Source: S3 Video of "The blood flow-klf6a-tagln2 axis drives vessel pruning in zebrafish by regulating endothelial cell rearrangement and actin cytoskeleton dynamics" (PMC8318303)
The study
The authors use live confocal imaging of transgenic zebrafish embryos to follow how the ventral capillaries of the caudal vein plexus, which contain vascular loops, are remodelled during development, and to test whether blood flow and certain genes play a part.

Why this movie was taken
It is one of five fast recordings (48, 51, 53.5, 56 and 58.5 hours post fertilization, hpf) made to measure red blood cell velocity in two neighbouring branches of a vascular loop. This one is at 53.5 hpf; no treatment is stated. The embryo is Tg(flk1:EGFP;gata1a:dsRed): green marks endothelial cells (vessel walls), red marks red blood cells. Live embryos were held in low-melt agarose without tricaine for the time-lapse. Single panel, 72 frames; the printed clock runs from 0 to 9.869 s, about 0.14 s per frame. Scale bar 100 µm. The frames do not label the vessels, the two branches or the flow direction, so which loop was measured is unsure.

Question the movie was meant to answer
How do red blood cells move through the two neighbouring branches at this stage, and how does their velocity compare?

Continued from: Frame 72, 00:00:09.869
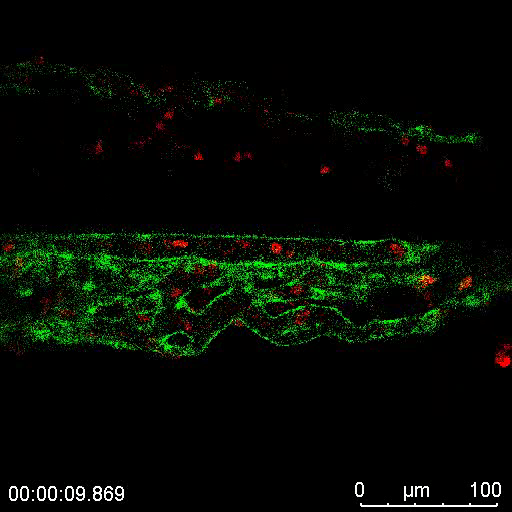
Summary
The tail circulation of this 53.5 hpf embryo carries blood tailward in the probable caudal artery and headward through the ventral venous plexus. Over 9.9 s the flk1:EGFP-outlined walls keep their layout, apart from a tiny pulsation of the arterial wall at about 2.3 beats per second (140 per minute). Gata1a:dsRed cells reach the arched loop in groups, pass beneath the arch, cross the notch and continue along the dorsal side of the ring-walled island. The groups come less often than the heartbeat, so they mostly reflect uneven cell spacing. When whole rows of cells are compared between consecutive frames, the best-supported shifts are about 500 to 600 µm/s headward in the vein and 430 to 600 µm/s tailward in the artery. These come in the slower part of each beat. In the faster part cells probably reach about 800 µm/s in the vein, and at least that in the artery. Slower links between nearest cells occur no more often than between unrelated frames, because a cell usually travels farther in 0.14 s than the gap to its neighbour. Channels dorsal to the arch carry occasional cells.

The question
The movie answers this partly. Beneath the arch, red cells move headward in a pulsatile stream, with a modelled mean near 650 µm/s. The arm along the ventral wall has an open lumen, yet no clear red cell is seen in it in any of the 72 frames, so no velocity ratio can be given from red cells. This is probably the intended loop. The study's other recordings show the same arch and notch: red cells mostly use the ventral arm at 48 hpf, use both at 51 hpf, and at 56 hpf use only the arch side, with the ventral arm interrupted by endothelium. At 53.5 hpf the ventral arm has therefore lost its red cells but not yet its lumen. The loop is unlabelled, the single plane may miss cells, and plasma flow was not imaged. Whether losing red cells causes the pruning cannot be told from this sequence.

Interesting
1. The ventral arm may carry plasma or nearly still fluid. In zebrafish caudal vein plexus, segments that lose red cells have been seen to narrow and regress, with plasma skimming proposed as the cause of uneven red-cell supply [PMC8220266]. Confidence that red cells are scarce here is high; confidence in plasma skimming rather than stopped flow is low. A plasma tracer with fast volumetric imaging would test it.

2. Artery and vein appear to pulse nearly together: the steps with the clearest shifts fall at the same points of the beat in both. Confidence is moderate, because three samples per beat would hide a delay of about 0.04 s, and the highest speeds come from a fitted model and from smear of arterial cells during the scan. Other work on zebrafish at 2 to 3 days gives median peak speeds near the tail of about 1,340 to 1,690 µm/s in the artery and 940 to 1,180 µm/s in the vein [PMC9251365], so slow values from nearest-cell matching would be surprising. Imaging at more than 50 frames per second would settle it.

3. Gata1a-channel spots between the artery and dorsal vessel, and one at the notch apex, stay put from 0 to 9.869 s. The notch spot lies just outside the endothelial wall, so it is not a cell stalled in the stream. The dorsal ones have no detected wall around them. They could be cells outside the circulation or non-erythroid signal; longer imaging with a brighter endothelial reporter would show which.

